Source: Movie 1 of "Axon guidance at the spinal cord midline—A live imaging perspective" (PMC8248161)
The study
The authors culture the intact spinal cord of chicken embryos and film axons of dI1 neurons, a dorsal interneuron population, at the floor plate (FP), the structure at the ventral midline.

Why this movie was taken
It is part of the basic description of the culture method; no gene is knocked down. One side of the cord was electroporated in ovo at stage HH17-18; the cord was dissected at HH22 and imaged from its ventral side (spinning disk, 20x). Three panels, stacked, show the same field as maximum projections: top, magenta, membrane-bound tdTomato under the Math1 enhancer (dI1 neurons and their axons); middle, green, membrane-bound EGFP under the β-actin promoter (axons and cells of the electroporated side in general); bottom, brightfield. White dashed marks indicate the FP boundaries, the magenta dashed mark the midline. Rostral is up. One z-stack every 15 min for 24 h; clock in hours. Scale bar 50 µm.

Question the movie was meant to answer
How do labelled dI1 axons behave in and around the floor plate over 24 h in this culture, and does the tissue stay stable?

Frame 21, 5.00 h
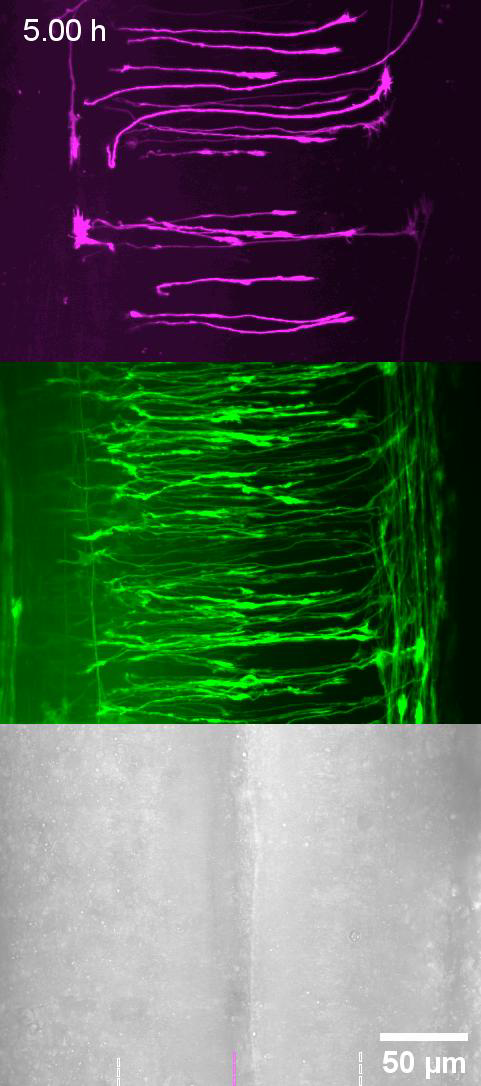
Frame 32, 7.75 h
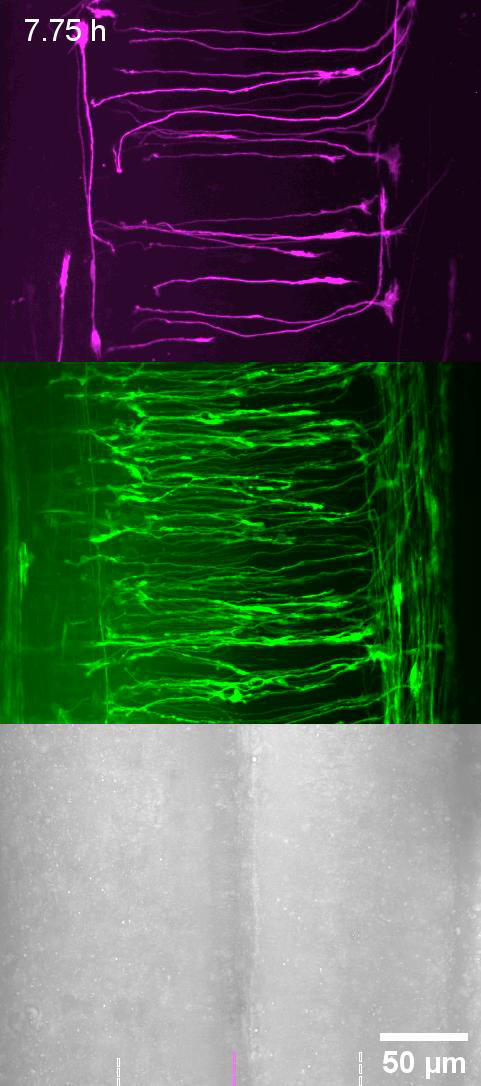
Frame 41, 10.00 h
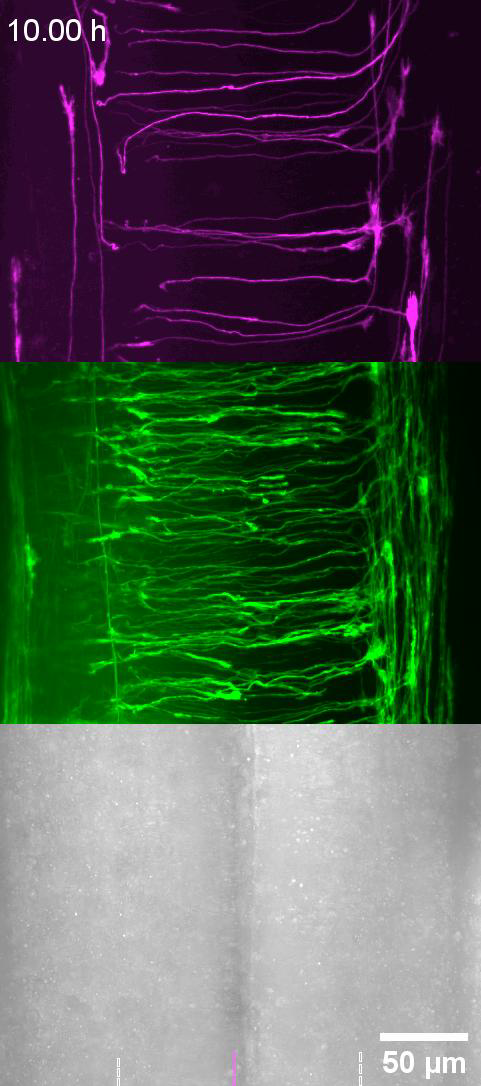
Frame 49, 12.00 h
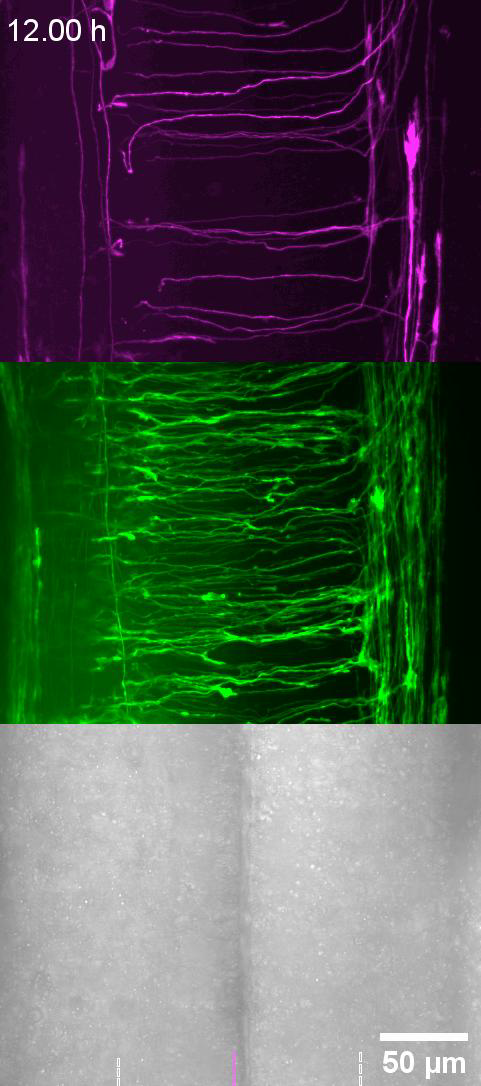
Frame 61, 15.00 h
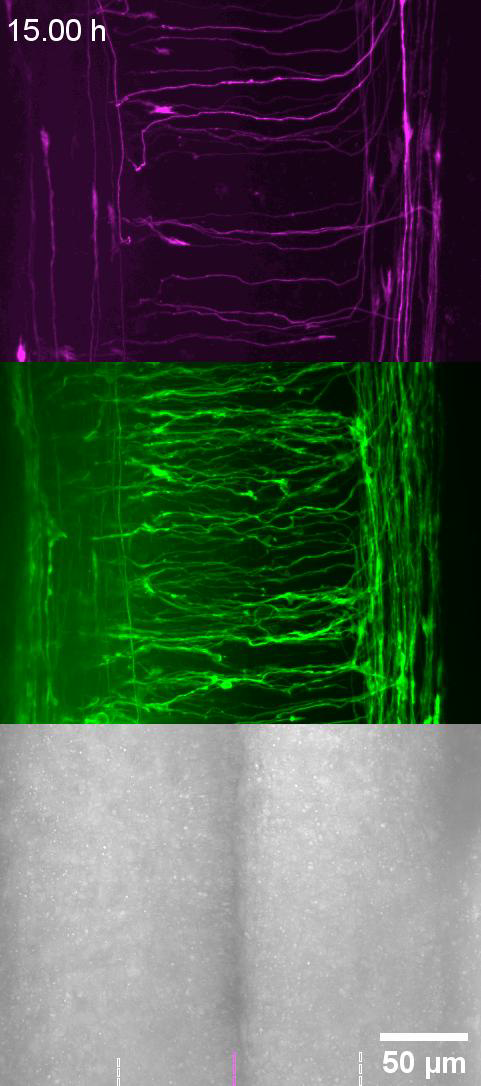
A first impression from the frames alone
Some dI1 axons touch the floor-plate edge, then leave it and grow rostrally on their own side; two such events occur at nearly the same rostrocaudal site hours apart. Seen: one growth cone edges to or just inside the border by about 4 h, swells, moves its leading edge laterally and climbs ipsilaterally, leaving a bent shaft. Another sits at the border from about 15.5 h, then turns rostrally by 18.5 h and leaves a similar bend close to the first. Other axons cross at this site. Known: an ipsilateral, rostrally projecting dI1 subtype exists. Inference: ipsilateral dI1 axons may sample the floor plate by contact and then be rejected, rather than never reaching it. The shared site may be a preferred contact point or track left by earlier axons. Alternatively, would-be commissural axons failed to enter in culture.

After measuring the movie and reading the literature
Same-side nerve fibres reach midline edge, then reverse
In one cultured chick spinal cord, two nerve fibres from a dorsal neuron population grew to the drawn edge of the midline floor plate, reversed sideways, and then climbed towards the head on their own side, while neighbours at the same spot crossed.

Contact between these growth cones and the floor plate could not be tested: there are no z-stacks, subtype markers or perturbations, and in the one independent cord where axons reverse, none of the two clearly reached the marked edge. What follows is narrower than the reader's inference.

The observation itself is real in Movie 1. One growth cone comes into focus near the entry border at 3.25 h, places its medial edge 2-5 µm beyond the border mark between 3.75 and 4.25 h, withdraws sideways by about 19 µm and climbs rostrally on its own side, leaving a bent shaft. Its lateral edge had wandered beforehand, so this is not a smooth advance and retreat. Thirteen hours later a second cone sits at the border for about two hours and does the same, about 11 µm further rostrally. That makes two clear cases; a third nearby is probable but crowded.

One correction matters. The tick is fixed while entry-side axons shift medially by some 18 pixels by 16 h. Against the tick the second cone is 15 µm inside; if the border moves with the axons, about 5 µm. The midline itself does not shift steadily, so that correction is an assumption.

In Movie 9, an independent cord, two axons turn back within the entry zone and climb rostrally, one of them less certainly. One stops about 25 µm short of the tick. Movie 4 shows none; its spiky border cone crosses. Movie 2 is the same cord as Movie 1.

The simplest account is anatomy. The paper notes ipsilateral Math1 axons in this recording and in vivo, and its section shows dI1 fibres descending obliquely to the border with the ipsilateral bundle just lateral. An axon on that route would arrive beside commissural axons, double back and turn. This is inferred; failed commissural axons remain possible. The shared site is weak evidence, because crossing axons favour it too.

The authors traced only axons that crossed completely, so this was left unmeasured. I opened Figures 3 and 6; the others were not viewed. Chick and mouse work establishes the ipsilateral subtype and its Robo2 dependence. Uncrossed retinal axons, which reshape before turning at the chiasm, are the known parallel, invoked in the paper for exit turns. What remains new is the live path of two axons in one cord: modest, and worth 3D filming with subtype markers.

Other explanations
1. Would-be commissural axons that failed to enter. For: crossing neighbours at the same site; late culture. Against: ipsilateral tract present in vivo at the matching stage. About 0.2; untested without subtype markers.
2. Projection only: cones pass above or below the edge. For: event 1 comes into focus from depth; only projections available. Against: the cones appear in focus alongside entering axons. Absence of contact about 0.35; this does not undo the reversal.
3. Tick or drift error. Partly correct for event 2 (15 µm falls to ~5 µm, a check, if the border moves with the axons). Not for event 1 (drift under 2 px).
4. Shared site is a preferred contact point or track. For: 2 clear and 1 probable event within about 20 µm of a ~200 µm field. Against: it is also a favoured commissural entry and labelled axons arrive in clusters; no statistics possible. About 0.15. Event 2 joins an occupied longitudinal tract, so following after the turn is plausible but untested.
5. Event 2 is a branch or retraction of a crossing axon, as it sits beside a knot of crossing shafts. About 0.1. Not event 1.

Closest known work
Nearest opened: PMC8248161 (source): same population and recording, reports the ipsilateral tract and cites the chiasm parallel (Godement 1994; Sretavan & Reichardt 1993, known here only through this paper). Left as new: the live path of 2 clear axons to the entry border, back laterally, then rostrally.
PMC2704203 (opened, passages): chick dI1 project rostrally ipsi- or contralaterally; ipsilateral ones turn in the lateral funiculus, caudally at sacral level. Open books at E6; different position, no dynamics.
PMC8263054 (opened, passages): mouse ipsilateral dI1 are Robo2-positive, Robo3-negative; Robo2 loss misguides them. No live approach.
PMC12447952 (opened, passages): review of ipsi/contralateral retinal growth cones at the chiasm; general on live imaging.
PMC4118263, PMC3507651 (search abstracts only): longitudinal axons balance floor-plate attraction and repulsion; whether midline crossing is needed for later decisions. Related, no match.

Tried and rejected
Static tick as border for event 2: replaced after registration showed ~18 px medial shift by frame 65. Threshold tracking failed for event 2 in frames 62-69 (dim; picked up other blobs). Fixed-window tracking of the old hook was unstable late. Orientation-based detection of the left border failed in most frames, and the brightfield midline did not move steadily. First registration call errored, redone in a check. Shared site not tested statistically: too few events. Earlier claims narrowed: repeat of edge contact in Movie 9 is not supported; "enlarged threefold" and "resembles exit cones" dropped as measurements, since area includes shaft and saturated pixels.

